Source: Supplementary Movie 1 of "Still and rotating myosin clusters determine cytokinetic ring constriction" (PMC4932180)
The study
The authors place dividing mammalian cells and fission yeast (Schizosaccharomyces pombe) upright in microfabricated wells, so that the whole actin and myosin ring of a dividing cell lies in one focal plane, and they study the ring's internal organization and dynamics over time.

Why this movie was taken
It illustrates the set-up, with several live fission yeast cells imaged at once, end-on, in one field at 18°C. No drug treatment is mentioned. There is a single greyscale channel: myosin, labelled with Rlc1-mCherry, appears bright. The caption refers to four rings in focus; other blurred glows in the field are not identified. Text printed by the authors sits beside the rings of interest; in the paper, 'arms' means myosin-labelled extensions reaching out from a ring. The printed clock is hh:mm:ss and runs from 00:00:00 to 03:35:36, about 32 s between distinct frames (calculated from the clock); many file frames are repeats. Scale bar 4 µm.

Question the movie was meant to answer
Can whole rings be followed in a single focal plane in several cells at once, and what happens to the size, shape and brightness of each over time?

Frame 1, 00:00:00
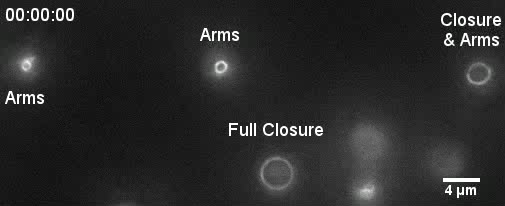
Each fission yeast cell here is dividing with a cytokinetic ring, a band of actin filaments, myosin II and crosslinkers anchored to the plasma membrane at the cell's middle. Rlc1 is the myosin regulatory light chain, so Rlc1-mCherry reports where the motors sit. From other work, the ring pulls on the membrane and keeps the pore round, while the septum built behind the membrane pushes inward; turgor opposes both, and ingression and septum growth can continue without F-actin, so how the work is shared is debated (PMC8471060). Because the cells stand upright, each division plane lies flat in focus, and the experiment can ask how a whole ring's size, shape and myosin density change together.

The four cells are at different stages of constriction. The widest ring, about 3.6 µm in outer diameter, is near full cell width, so it has probably barely begun to close; another is at about 2.6 µm. Both are thin, round and fairly even, with no obvious large myosin clusters at this resolution. The other two have narrowed to roughly 1.4 and 1.1 µm and are brighter, suggesting that myosin is concentrated as the perimeter shrinks, although out-of-focus light may add to this. The smallest already extends a short myosin arm outward from one side, so its outline is no longer a simple circle.

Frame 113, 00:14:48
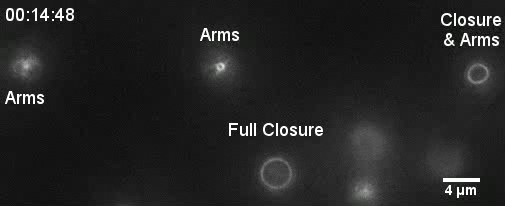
The two advanced rings are now shedding organized myosin while they close. In the most advanced cell, a curved arm already loops out beside the ring between about 2 and 4 minutes, while its opening can still be traced until about 9 minutes. By 10 minutes several curved arms radiate from it, and it ends as a dimmer, irregular patch with no opening. Closure has probably given way to disassembly, with actomyosin strands peeling from a perimeter that can hold less material, although some drift out of focus could add to the blur. In upright cells elsewhere, filamentous tendrils of ring proteins extend from the shrinking ring late in constriction, a process called shedding (PMC11433389).

The next ring narrows from about 1.4 to 1.0 µm at roughly 0.03 µm per minute. It keeps its opening but extends faint arms from about 10 minutes, so arms form before closure is complete. The mid-sized ring shrinks from about 2.6 to 2.4 µm, about 0.016 µm per minute, and stays smooth. The widest is constricting too, from about 3.6 to 3.5 µm at about 0.01 µm per minute. The cells therefore do not share one pace: the closer a ring is to closure here, the faster it shrinks.

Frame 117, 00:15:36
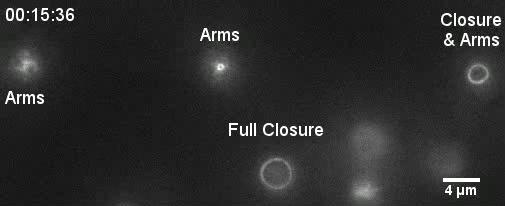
The three open rings change little over these 48 seconds on the clock, as expected for slow closure. The mid-sized ring steps down by about 0.05 µm, several times what its earlier pace of about 0.016 µm per minute allows. The step coincides with a jump in overall brightness, so the recording was probably paused here for longer than the clock shows. It and the widest ring stay round and even, with no gap or large myosin cluster. The brightening extends to empty background, so it does not show myosin recruitment.

Faster change is visible only where the ring has already lost its order. In the most advanced cell, the myosin patch changes shape from one time point to the next while staying in place, so the remaining strands are probably still being pulled, released or turned over, although focus and noise contribute. The second most advanced ring keeps its small opening, but the short extension at its edge is no longer distinct. That arm may have detached, dissolved or left the focal plane; so brief a loss does not show that shedding has stopped.

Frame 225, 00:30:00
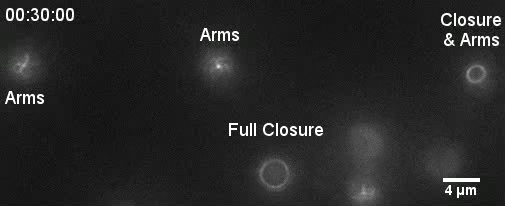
The second most advanced ring now follows the first from closure into disassembly. Its small opening is still visible at about 20 minutes but is lost by about 22, leaving a bright myosin spot with thin arms radiating from it. Arms are clear again by 17 to 18 minutes, while the ring is open, so their earlier disappearance did not mean shedding had stopped. Probably actomyosin bundles lose their hold on the shrinking ring but stay attached at one end, carrying myosin away together rather than as single molecules.

In the most advanced cell, the shed strands outlast the ring by many minutes, rearranging from a cross-like cluster to a slender, bent strand as myosin signal fades. Continued motor pulling and actin turnover could explain this, with bleaching adding to the loss.

The mid-sized ring narrows to about 2.1 µm and the widest to about 3.3 µm. The widest ring's pace has edged up to about 0.013 µm per minute, so it is gaining speed rather than closing uniformly, perhaps as septum synthesis gets under way behind it. Both remain smooth and armless, without visible brightening.

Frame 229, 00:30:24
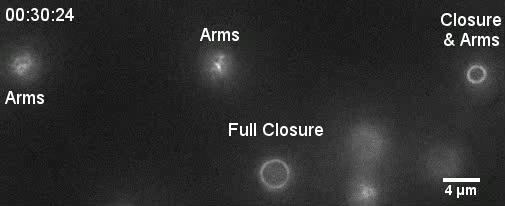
The two open rings barely change over these 24 seconds on the clock, and both stay round, continuous and armless, so their myosin remains evenly held around the membrane. Each is slightly smaller than its trend predicts, by a few hundredths of a micrometre, just as the whole field brightens, so the recording may have paused for a minute or two here. Empty background brightens as well, so the rings' stronger signal is not evidence of added myosin.

The remnants of the two closed rings change more than the rings themselves. In the second cell, the compact myosin spot now looks like a short, branched strand, while in the first the slender bent strand gives way to a more diffuse patch. Freed from an evenly anchored ring, the actomyosin bundles can probably swing, fold or slip as motors pull and crosslinks release. With only one time step, possibly longer than the clock shows, these changes do not give a reliable speed. Tilting out of the focal plane could look the same, so the diffuse patch does not show that the strand has dissolved.

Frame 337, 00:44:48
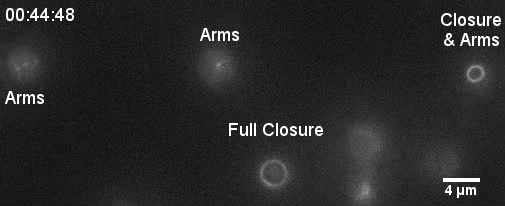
The two closed cells are now dismantling their shed actomyosin, and myosin is probably returning to the cytoplasm. In the second cell, the bright strand shortens to a small spot by about 40 minutes and then to a faint speck within a diffuse glow about as wide as the cell. In the first, the diffuse patch re-forms a compact strand by 35 minutes, so its earlier blurring was not final dissolution. It then breaks into weak flecks over a similar haze. Actin turnover and loss of crosslinks would free myosin this way. Bleaching alone should dim the open rings similarly, yet they stay distinct; local tilting or defocus of the remnants remains possible.

The widest ring narrows from about 3.3 to 3.0 µm and is still speeding up, now near 0.017 µm per minute against 0.01 at the start. In other work ring closure and septum ingression begin slowly and quicken once further glucan synthases arrive (PMC10890238), which could explain this. The mid-sized ring reaches about 1.9 µm at about 0.011 µm per minute. Both stay round, continuous and armless, suggesting that their myosin is still evenly anchored.

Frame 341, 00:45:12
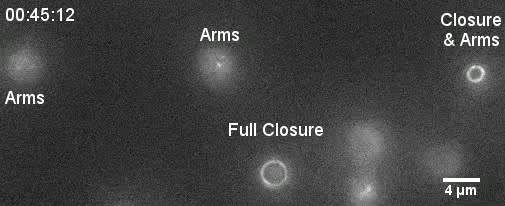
The two open rings change little over these 24 seconds on the clock. The widest stays near 3 µm and the mid-sized near 1.9 µm, both continuous and armless, so their myosin still appears evenly anchored to the membrane. The widest is about 0.04 µm smaller than its trend predicts, roughly two extra minutes of closure at its current pace, so the recording was probably interrupted briefly here.

In the second closed cell, a compact myosin speck persists at the centre of the haze, so at least a little actomyosin is still held together. In the first, the weak flecks are less distinct within a cell-wide glow, consistent with the last strands coming apart, though noise or a small tilt could hide them for one time point.

The whole field brightens again, empty background included, as it did near 15 and 30 minutes. These repeated jumps at regular intervals probably come from separate stretches of recording with different settings or display scaling, so neither the brighter rings nor the stronger haze shows myosin recruitment or release.

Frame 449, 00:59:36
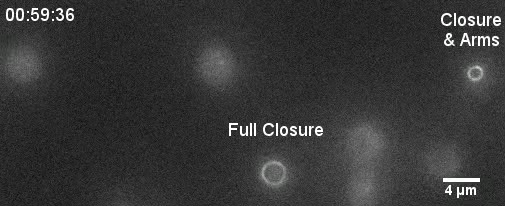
The two closed cells have almost finished taking their shed actomyosin apart. In the second, the myosin speck weakens and blurs after about 50 minutes but stays just above the cell-wide glow to the end, shifting a little to one side. The first cell shows at most a brief fleck near 52 minutes before only haze remains. Most myosin has probably dispersed into the cytoplasm as actin bundles came apart, although bleaching or defocus could hide tiny remnants. In an unidentified cell near the field edge, a bright myosin streak also shrinks to a spot and fades, perhaps the end of another ring.

The two open rings keep constricting, but not at one pace. The widest goes from about 3.0 to 2.7 µm at nearly 0.019 µm per minute, almost twice its starting rate, while the mid-sized goes from about 1.9 to 1.7 µm at about 0.012. Both stay round and armless. Measured against the haze of non-ring cells, which corrects for display and bleaching, each holds somewhat more myosin per unit length than at the start, while its total falls slightly. Myosin is probably concentrating as the perimeter shrinks, with a little leaving.

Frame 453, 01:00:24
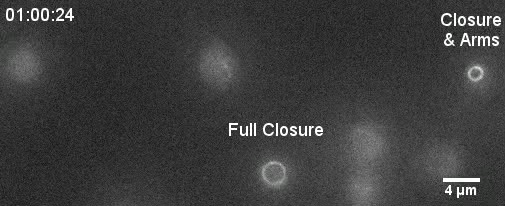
In the closed cell nearer the widest ring, shed actomyosin is not yet fully dismantled. Its faint myosin remnant, just above the cell-wide glow in the minutes before, now sits toward one side of the cell and looks more distinct at the last time point. Loose bundles may have been drawn together by remaining motors, or the remnant may have moved or come back into focus; the signal is too weak to tell these apart, and it need not count as regrouping. The closed cell at the field edge still shows only haze.

The two open rings do not measurably constrict in 48 seconds, staying near 2.7 and 1.7 µm, continuous and armless. The smaller looks slightly oval at one time point and round again at the next, too brief to call a shape change. Empty background brightens again, so neither ring shows myosin recruitment.

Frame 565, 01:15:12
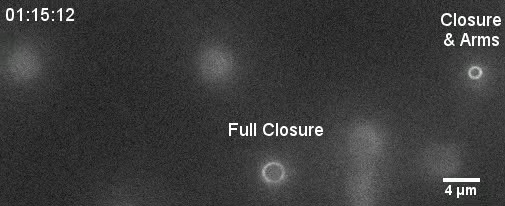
The two open rings keep closing, the wider from about 2.7 to 2.5 µm at about 0.016 µm per minute and the smaller from about 1.7 to 1.5 µm at about 0.013. The smaller does not clearly speed up as its curvature rises. That fits septum growth as a limit but does not isolate it, because the wider ring has changed pace. Both remain continuous. Relative to the haze of non-ring cells, the wider ring's myosin per unit length rises slightly and the smaller's holds or edges up, while each ring's total declines, so concentration into a shorter perimeter slightly outruns loss. The smaller ring ends slightly oval, a difference near the resolution limit.

The smaller ring still has no arms. The first two cells showed theirs at about 1 µm, so shedding of whole bundles may begin only when the ring is tighter than this.

In the closed cell nearer the widest ring, the flecks fade by about 62 minutes but a faint remnant shows again from about 64 to 70 minutes, clearest near 66, before it merges with the haze. A few bundles therefore held together for over 40 minutes after the opening closed. The first closed cell keeps only haze, consistent with dispersed myosin, though defocus could hide small remnants.

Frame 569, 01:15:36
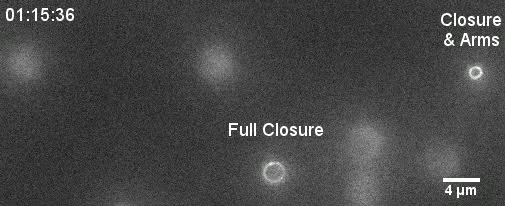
The two open rings change little over these 24 seconds on the clock. At about 0.015 µm of diameter per minute, closure would move the membrane far less than the image resolves. The wider ring is about 0.03 µm smaller than its trend predicts, which suggests another short recording pause rather than a burst of constriction. It stays near 2.5 µm and the smaller near 1.5 µm, both continuous and armless, so their actomyosin still appears anchored all the way around.

The smaller ring looks rounder again, so its slight oval shape a moment ago was probably noise or a brief tilt rather than uneven septum growth. The wider ring's myosin looks a little patchier, with a brighter stretch on one side. Motors could be gathering there for a moment, but a single noisy time point cannot separate that from chance, and it would have to persist to count as a cluster.

Empty background brightens along with the cells, as at earlier jumps, so the brighter rings do not show myosin recruitment. Both closed cells still show only haze, with no remnant re-forming.

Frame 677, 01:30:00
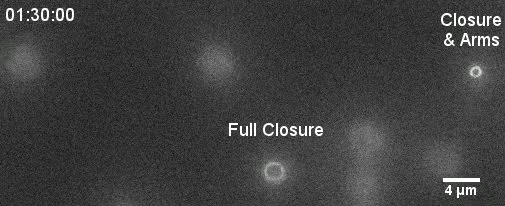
Constriction continues in both open cells, and the smaller ring is now speeding up. The wider ring narrows from about 2.5 to 2.2 µm at a steady 0.016 µm per minute. The smaller goes from about 1.5 to 1.3 µm at nearly 0.018 µm per minute, against about 0.011 to 0.013 over the previous 45 minutes. A ring whose own tension drives closure might quicken as its curvature rises, and faster septum synthesis would look the same, since the movie shows neither tension nor septum.

The wider ring's brighter stretch is gone within about two minutes and does not settle at one place, so it was not a lasting myosin cluster. Both rings remain continuous and armless, so their actomyosin is probably still anchored all around. They look slightly dimmer, but the background and cell hazes dim too. Relative to that haze, myosin per unit length holds steady in the wider ring and rises by roughly a fifth in the smaller, although sharper focus could exaggerate the rise.

Both closed cells keep only diffuse signal, with no remnant re-forming.

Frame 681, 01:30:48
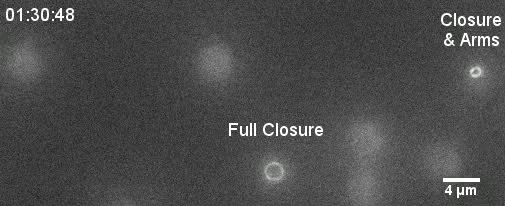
Neither open ring measurably constricts in these 48 seconds, in keeping with closure at about 0.016 µm of diameter per minute. The wider ring stays near 2.2 µm, round and continuous, and its small bright spots shift from one time point to the next, so no lasting myosin cluster has formed.

The smaller ring, near 1.3 µm, looks a little oval by the end, with a narrower, slanted opening and a thicker-looking band on one side. Myosin could be bunching there as the ring nears the size at which the first two cells shed arms, but similar ovals have come and gone before, so a tilt or noise is as likely. No arm is visible yet.

Empty background brightens again along with the cells, so neither ring shows myosin recruitment. The closed cells keep only diffuse signal, with no strand re-forming.

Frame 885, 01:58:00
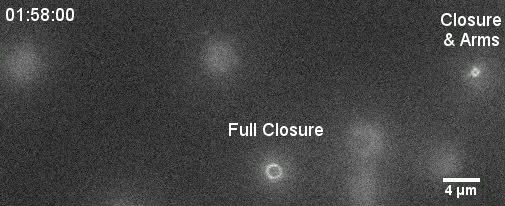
The smaller open ring has begun shedding myosin before it closes. A faint but distinct arm reaches out from one side at successive time points from about 01:50:24 to 01:52, its far end moving outward until it fades, and an arm on the same side is present again at 01:58. The ring has then reached about 1 µm, the size at which the first two cells showed arms, and it keeps a tiny opening. In other work myosin shedding also starts late in constriction, when the ring is roughly 60 to 70% constricted, and the shed fragments are dimmer than the ring (PMC11433389). The ring narrows from about 1.3 to 1.0 µm, at first near 0.016 µm per minute and more slowly toward the end.

The wider ring narrows from about 2.2 to 1.8 µm, at about 0.016 µm per minute and then about 0.013, and stays continuous and armless. Relative to the haze of non-ring cells its myosin per unit length is about 40% above the starting value, while its total is down by about 40%, so the ring both concentrates and loses myosin as it shrinks. The closed cells keep only diffuse signal, supporting completed disassembly.

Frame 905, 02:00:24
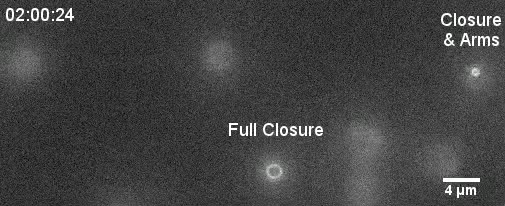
The smaller ring is shedding a myosin arm while its opening is still just visible. At about 1 µm across, it extends an arm of a little under 1 µm from the same side at most of the time points, reaching farthest near 01:59:12 to 01:59:36, and it looks more compact again by the end. The arm's recurrence at one place makes noise an unlikely explanation. A bundle end has probably slipped off the ring while the rest stays attached, and it may swing, retract or dissolve between time points. In another movie of this study, at 27°C, such arms rotate around the ring, so a change of position need not mean detachment.

The wider ring shrinks by at most a few hundredths of a micrometre, near the limit of detection. It stays near 1.8 µm, continuous and armless, and its brighter stretches do not persist in one place, so its myosin still appears anchored all around. The two closed cells show only diffuse signal, with no strand re-forming.

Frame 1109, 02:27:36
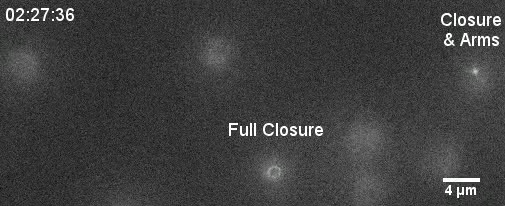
The smaller ring now passes from closure into disassembly. Its opening is hard to make out by about 02:09:36 and gone by about 02:14, leaving a bright myosin spot. Arms leave it throughout this time, on one side near 02:02 and 02:06, toward the opposite side near 02:10, and as a faint loop around 02:13 to 02:16. They are fainter than those of the first two cells, and the spot shrinks to a dim point by the end. Part of the remaining actomyosin therefore leaves in bundles, while the rest probably comes apart near the closure site.

The wider ring narrows only from about 1.8 to 1.5 µm, slowing from about 0.01 to 0.007 µm per minute, less than half its best pace. It stays continuous and armless but loses myosin: relative to the haze of non-ring cells its signal per unit length, which had risen until now, falls by about a fifth, and its total by about a third. The ring is no thicker, so defocus is not the main cause. Weaker pulling by a depleted ring could slow closure, or stress from accumulated light could slow both ring and septum; the movie cannot separate these.

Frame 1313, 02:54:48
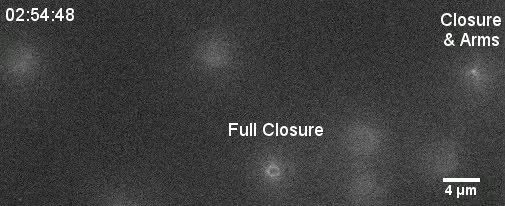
The remaining ring is still constricting but running down, while the third closed cell holds on to a small cluster of actomyosin. The open ring narrows only from about 1.5 to 1.4 µm in 27 minutes, its pace falling from about 0.007 to 0.003 µm per minute, a fifth or less of its best. It stays continuous and armless, and its brighter stretches do not persist in one place. Its myosin per unit length and its total both keep falling relative to the haze of non-ring cells, so myosin leaves faster than shrinkage concentrates it. Loss of motors could be weakening the pull, or a stalled septum could be holding the ring open. It has not reached the roughly 1 µm at which the other three shed arms.

In the third cell, the myosin point persists near the closure site, fading slowly, at times elongated and at times with a faint short arm, for example near 02:51. Motors and crosslinkers probably still hold a few bundles together, so disassembly there is slower than the earlier shrinkage suggested. At about 40 minutes after closure, this remnant has lasted about as long as those of the first two cells. Their diffuse signal shows no re-formed strand.

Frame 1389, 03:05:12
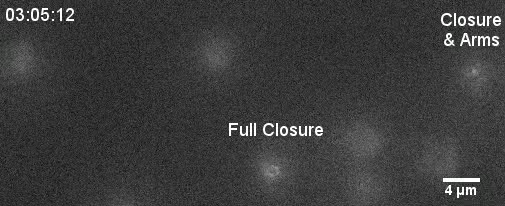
The last open ring has almost stopped constricting, with no switch to visible shedding. It goes from about 1.40 to 1.36 µm in 10 minutes, about 0.003 µm per minute, a change at the edge of detection. Its small opening persists and no arm extends from it, although it has not reached the roughly 1 µm at which the others shed theirs. The band looks patchier, dimmer and less crisp in the last few minutes, when myosin may be leaving or the ring loosening, but slight defocus or noise could do the same. The third cell's ring was still closing at 0.016 µm per minute when it was this narrow, so small size alone does not explain the near-halt; motor loss, a stalled septum or light damage are possible causes.

In the third cell, a compact myosin point stays at the closure site about 50 minutes after the opening disappeared, now outlasting the remnants of the first two. Residual crosslinking probably holds this small actomyosin cluster together, so the time needed to dismantle a closed ring varies between cells. The first two cells keep only diffuse signal.

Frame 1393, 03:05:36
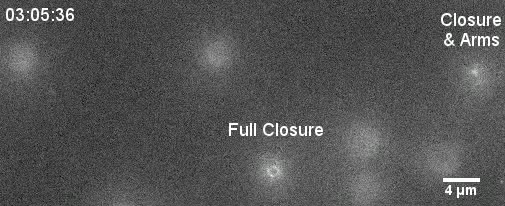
The last open ring is still intact and does not measurably constrict in these 24 seconds, as expected now that its closure has nearly stopped. It stays between 1.3 and 1.4 µm with a small, distinct opening and no arm. Its outline is clearer than a moment ago, so the less crisp band noted in the last few minutes was probably noise or slight defocus rather than the ring loosening. Myosin is still uneven around it, but the brighter spot now sits on a different side, which argues against a lasting cluster.

In the third cell, the compact myosin point remains at the closure site, so residual crosslinks are probably still holding a little actomyosin together. The first two cells keep only diffuse signal. Empty background brightens along with every cell, as at earlier jumps, so the stronger ring and hazes do not show myosin recruitment or release.

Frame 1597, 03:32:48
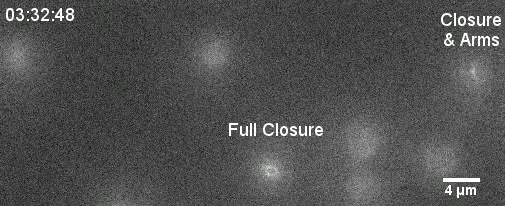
The last open ring has stopped constricting without closing. It stays near 1.3 µm for all 27 minutes, with any shrinkage below what can be measured, although it had been closing at 0.016 to 0.019 µm per minute at its fastest. Its small opening is hard to trace at some time points but persists to the end, the brighter side keeps changing, and no clear arm extends from it. Its myosin per unit length continues to fall relative to the haze of non-ring cells, to well below its starting level, so the ring is losing motors rather than bunching them. A depleted ring may pull too weakly, the septum may have stopped growing, or accumulated light may have injured the cell; in S. pombe other work ties growth impairment to cumulative excitation light (PMC7718758). In a movie from this study at 27°C, a similar myosin ring shrank to about 0.5 µm without such a halt.

In the third cell, the myosin point persists nearly 80 minutes after its opening vanished, about twice as long as the first two remnants lasted. It ends dimmer and slightly elongated, so a few crosslinked bundles are probably loosening slowly, though a tilt could also spread the point. The first two cells show only diffuse signal.

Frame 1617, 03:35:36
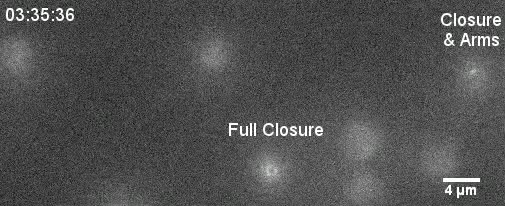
The last ring is stalled, still open, when the movie ends, so its final closure and disassembly go unseen. Over these 2 minutes 48 seconds it stays near 1.3 µm, as it has for about half an hour, with its small opening visible at most time points. The brighter side keeps shifting and no arm extends, so its remaining myosin is probably still anchored around the membrane. The authors label this cell full closure, but a closed ring is not shown here. Over the movie this ring first gained speed, then slowed and halted, so its average pace hides the biology and does not by itself support a constant septum-set rate.

In the third cell, the myosin remnant persists at the closure site, going from elongated to compact, then to a short strand at a different angle. This weakens the earlier suggestion of steady loosening: a few crosslinked bundles are probably pivoting or being re-gathered by motors, though noise and tilt contribute. The first two cells keep only diffuse signal.

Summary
Fission yeast divide with an actomyosin ring that, in other work, pulls while the septum pushes inward, both against turgor. Upright cells show the whole Rlc1-mCherry ring here; actin, septum and tension are unseen.

The two smallest rings finished first. One lost its opening by about 10 minutes, the other by about 22, and both extended myosin arms while still open. Their remnants bent, regrouped and faded to cell-wide haze, by about 55 and 70 minutes, probably as bundles came apart. The mid-sized ring narrowed from about 2.6 to 1.0 µm by 01:58, extended arms from 01:50 and closed by about 02:14; its remnant persists at 03:35:36. The widest narrowed from about 3.6 to 1.3 µm, continuous and armless, but stalled after about three hours and was still open at the end.

Closure had no single pace. The widest ring quickened from 0.010 to 0.019 µm of diameter per minute in the first hour, held about 0.016 until 01:44, then slowed to nothing. The mid-sized varied between 0.011 and 0.018, and the second ring reached about 0.03. Arms appeared near 1 µm outer diameter.

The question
Largely answered. Whole rings can clearly be followed in one plane in several cells at once: four are resolved at 00:00:00 and two remain sharp at 01:15:36. The larger rings shrink and stay nearly round (00:44:48, 01:15:36), while small rings extend arms, lose their openings and become spots (01:58:00, 02:27:36). Complete closure of the widest ring is not shown: it still appears open at 03:35:36, despite its label. Raw brightness misleads, because the background jumps about every 15 minutes. Relative to the haze of non-ring cells, myosin per unit length rises by about 40% in the widest ring over two hours and somewhat in the mid-sized one, while ring totals fall. In the widest, density then drops to well below its starting value.

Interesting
First, the widest ring's slowing and stall coincide with its loss of myosin. Too few motors, a halted septum or cumulative light damage could explain both; the third ring also slowed a little after 01:44, which suits a shared cause such as light. Confidence is moderate for the timing, low for the cause; vary light dose and label the septum.

Second, arms appeared near 1 µm in three cells, at different clock times. Myosin shedding late in constriction is known from upright cells elsewhere (PMC11433389), though there it began in somewhat larger rings; faint early arms may be missed here. Loss of anchorage at high curvature is one possible cause. Image actin and membrane anchors together, and alter crosslinker levels.

Third, the third cell's remnant lasted over 80 minutes, against about 45 in the first two. Crosslinking might differ, or disassembly might slow under light. Confidence is low with three cells; compare many cells, with photobleaching recovery and cofilin mutants.

